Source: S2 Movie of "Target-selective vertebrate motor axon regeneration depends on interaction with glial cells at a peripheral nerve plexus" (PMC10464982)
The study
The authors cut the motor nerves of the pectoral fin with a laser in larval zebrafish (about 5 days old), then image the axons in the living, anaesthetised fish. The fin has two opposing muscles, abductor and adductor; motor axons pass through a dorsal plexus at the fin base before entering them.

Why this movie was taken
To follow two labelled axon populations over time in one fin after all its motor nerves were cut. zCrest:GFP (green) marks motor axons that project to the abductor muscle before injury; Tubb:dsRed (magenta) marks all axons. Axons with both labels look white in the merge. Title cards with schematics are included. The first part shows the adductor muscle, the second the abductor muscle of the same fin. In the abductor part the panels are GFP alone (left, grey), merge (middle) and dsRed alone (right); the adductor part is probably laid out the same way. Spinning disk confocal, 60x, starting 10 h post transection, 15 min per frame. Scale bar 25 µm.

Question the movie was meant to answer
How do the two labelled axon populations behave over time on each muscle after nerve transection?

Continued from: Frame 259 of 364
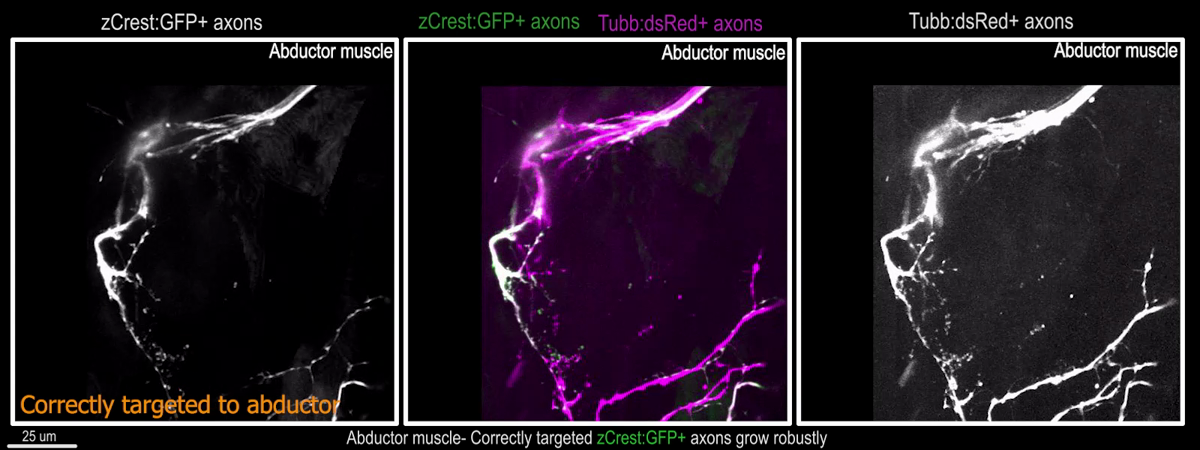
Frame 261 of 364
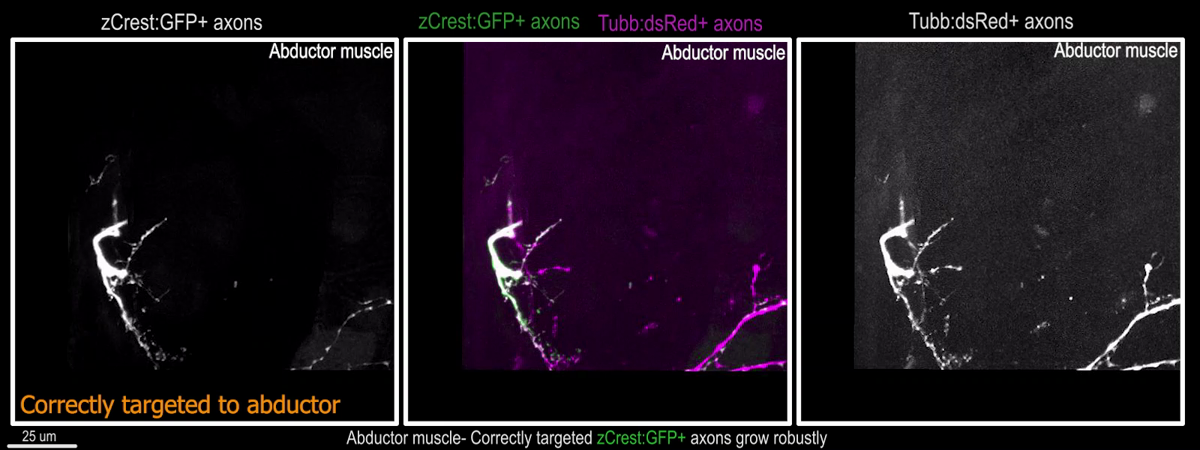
The former abductor axons remain intact on their own muscle and keep exploring it over roughly 15 minutes. Nerve 3 and the dorsal plexus vanish in both channels, but this almost certainly reflects a shift in imaged depth, at the same time point as on the adductor. The double-labelled bundle beyond them stays bright and continuous through its sharp turn, with no retraction bulb or new fragmentation, so the apparent cut end is not an injury.

From the looped region, an oblique double-labelled branch now reaches about 20 µm, perhaps 5 µm farther than before, consistent with continued growth, although the new depth may reveal more of it. A neighbouring branch ends in a small bulb and is mainly dsRed-positive, so it may belong to a GFP-negative or weakly labelled axon. The dsRed-only sprout from the untransected axon shows a fine, curved projection beyond the bead it grew into, suggesting active searching. The thin process near nerve 3 can no longer be judged.

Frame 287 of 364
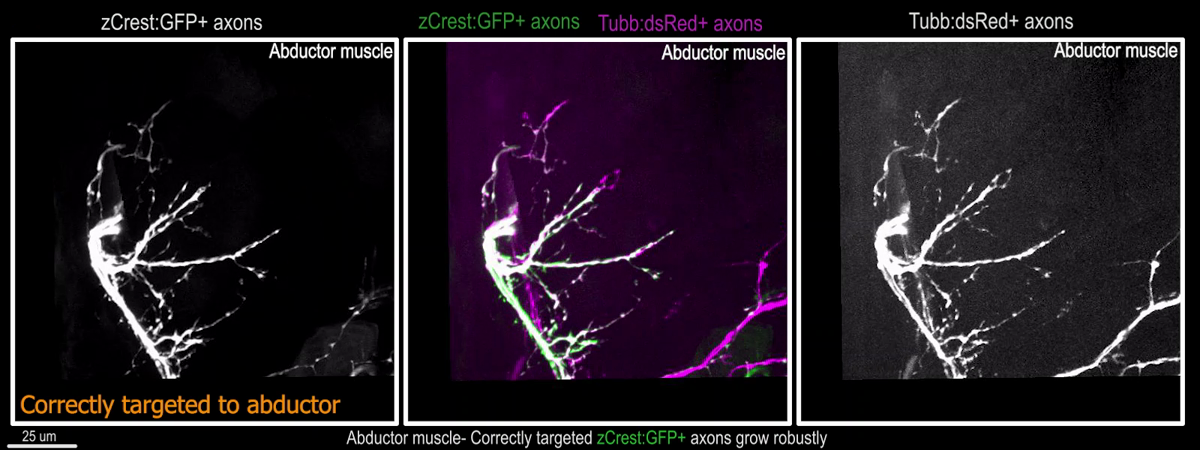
The former abductor axons now elaborate a true arbor on their own muscle, turning a sparse bundle into a branching fan in about three hours. From the looped region, one double-labelled branch has extended from roughly 15–20 µm to over 50 µm into the muscle and forked near its tip. The oblique branch beside it has nearly doubled, to more than 40 µm. Growth was modest at first, then quickened after about 7.5 hours, reaching 10–15 µm per hour at the leading tip. Meanwhile the main shaft thickens and gains side branches, probably as later axons follow the pioneers.

The leading tip carried mostly dsRed while advancing, but now carries both markers, so the branch I suspected was GFP-negative probably includes a former abductor axon. The shaft leading from the dorsal plexus briefly came back into view, still joined to the bundle, supporting a depth shift as the reason it had vanished. Thin double-labelled processes also arch out from beside the plexus and branch.

No major branch withdraws. However, GFP-positive axons also grew fast on the adductor before being trimmed, so persistence remains the test. The dsRed-only sprout of the untransected axon keeps its stalk and sends fine twigs, one of them sideways toward the regrowing fan.

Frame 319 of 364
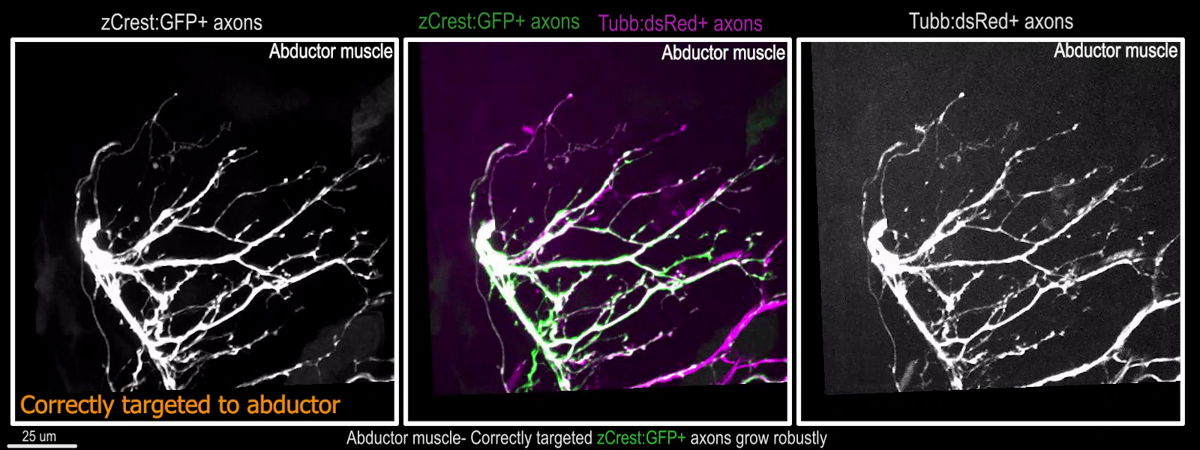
Former abductor axons keep expanding across their own muscle, and over about four hours no major branch withdraws. The leading double-labelled branch gains more than 40 µm, roughly 10 µm per hour, and reaches the edge of the imaged area while its shaft thickens, probably as later axons follow the pioneers. Short branches nearer the fin base lengthen and meet its fork by about 12 hours, while a link grows across from the oblique branch above. From about 12 hours the lower distal branches meet the sideways twig of the dsRed-only sprout from an untransected axon, and by 13 hours they lie against its stalk, so regrowing and spared axons share this territory without obvious avoidance. The fan has become a mesh, although some apparent junctions may be axons crossing or running together.

This is the persistence test so far. During similar hours in the same fin, the arrowed GFP-positive branch on the adductor was retreating quickly. General pruning, weak regrowth or imaging stress is therefore less likely than a muscle-dependent difference, probably in adhesion or synaptic stabilisation, which these labels cannot show. Some advancing tips near the dorsal plexus remain mostly dsRed-positive, so their identity stays open.

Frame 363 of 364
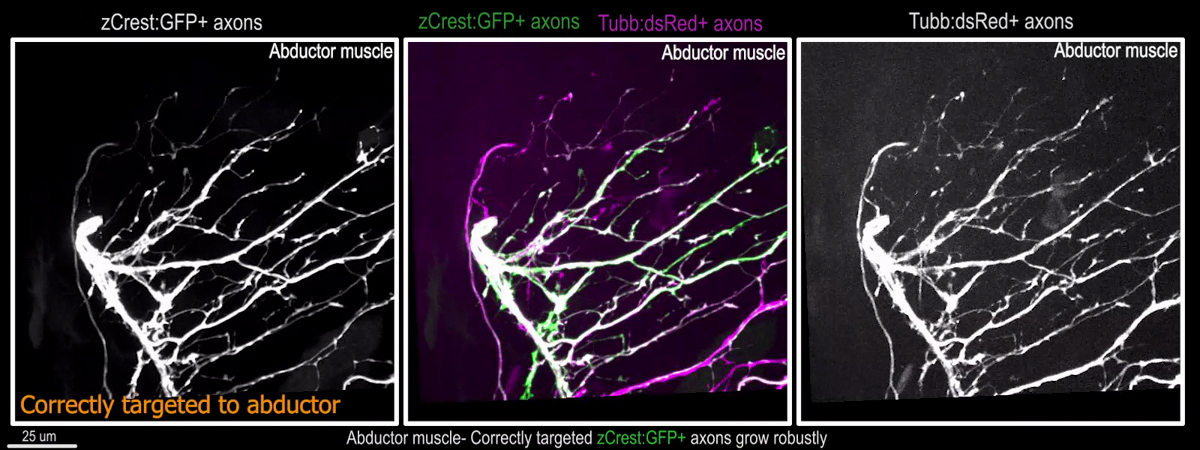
The former abductor axons are consolidating their mature-looking territory on their own muscle, keeping the main branches and filling the spaces between them. Over about five and a half hours the leading branches grew past the edge of the imaged area. A shorter branch nearer the fin base lengthened by roughly 25 µm, and fine double-labelled twigs now run roughly parallel between the trunks, probably spreading contacts across the muscle.

Refinement continues within this growth. The links where a distal branch meets the spared axon's sprout thickened over the first few hours and then thinned again, so individual connections are adjusted while the trunks persist.

During similar hours the adductor's arrowed GFP-positive branch finished disappearing. That strengthens the case for muscle-dependent stability, though some GFP-positive axons persisted on the adductor and this is one fin. Matched adhesion or synaptic stabilisation remains a guess.

The arched route beyond the dorsal plexus is now dominated by dsRed, as its dsRed strengthens and GFP weakens. GFP-negative axons may have joined it, but reporter dimming is possible.

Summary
Pectoral fin motor axons regrow into a fin whose muscles have lost their cut axons, and the axons that persist shape the final pattern. At 10 hours post transection (hpt), the adductor held only fragments and the abductor held fragments plus a few untransected axons, while nerve 3 ended in a stump and double-labelled processes had reached the dorsal plexus. At about 13 hpt the leading double-labelled process forked just beyond the plexus, one arm going to the abductor and the other into the adductor. On the adductor, GFP-positive axons, probably mistargeted, grew far alongside dsRed-only axons. From about 20 hpt one such branch formed a bulb and shortened, and by about 28.5 hpt it had disappeared. Its parent shaft survived and the dsRed-only network around it thickened. On the abductor, double-labelled axons branched from about 15 hpt, quickened after about 17.5 hpt, and by 29 hpt formed a dense arbor. Accurate reinnervation therefore probably combines imperfect sorting at entry with later selective pruning, perhaps through adhesion or synaptic stabilisation, which these labels cannot show.

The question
GFP-positive axons entered both muscles, but their later behaviour differed. On the adductor, several advanced, then some branches stalled or retracted (frames 105–181), while dsRed-only axons branched, thickened and persisted (77–181). On the abductor, GFP-positive axons kept extending and filling territory with no major branch withdrawn (287–363). The one early failed probe left from the plexus that both recordings share, so it belongs to neither muscle. dsRed-only processes on the abductor were few and uncertain in identity, apart from the untransected axons.

The movie answers the question clearly for this fin's main contrast, but only partly overall. Some GFP-positive axons remained on the adductor at the end, GFP dimmed along them, dsRed-only axons were hard to follow on the abductor, and a depth shift at about 16.5 hpt (79, 261) interrupts tracking. A control fin in another movie of this study shows a similar contrast, with GFP-positive branches shortening on the adductor while the abductor arbor persists. Neither shows the mechanism.

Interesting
1. Correction can act on single branches. The adductor branch was resorbed from its tip without fragmenting, while its parent lived on (117–181). This suggests a local stability signal. In other zebrafish motor nerves, a collagen made by Schwann cells is reported to destabilise misdirected regrowing axons [PMC7957880]. I am fairly confident of the event, not the cause. Labelling single axons together with synaptic and microtubule markers would test whether unstabilised branches are lost.

2. Untransected axons sprouted beside the denervated abductor (209–261), and regrowing branches later met one sprout (303–319). Collateral sprouting may contribute to reinnervation. I am moderately confident, although uninjured larvae may sprout too. Photoconverting spared axons and comparing them with uncut fins would test it.

3. The two muscles are entered from one fork (51, 233), and regrowing axons met debris trails on both sides (63, 257). The arm to the abductor was rich in GFP, yet some GFP-positive axons took the other, so sorting there is biased but imperfect. Old paths may guide growth without specifying muscle identity. This is tentative, because shared anatomy could produce the same route. In another fin of this study regrowing axons ran along Schwann cell membranes, and in other zebrafish motor nerves axons without Schwann cells failed to regrow to their original targets [PMC7957880]. Ablating Schwann cells near the fork before regrowth, with both axon labels present, would separate guidance from targeting.

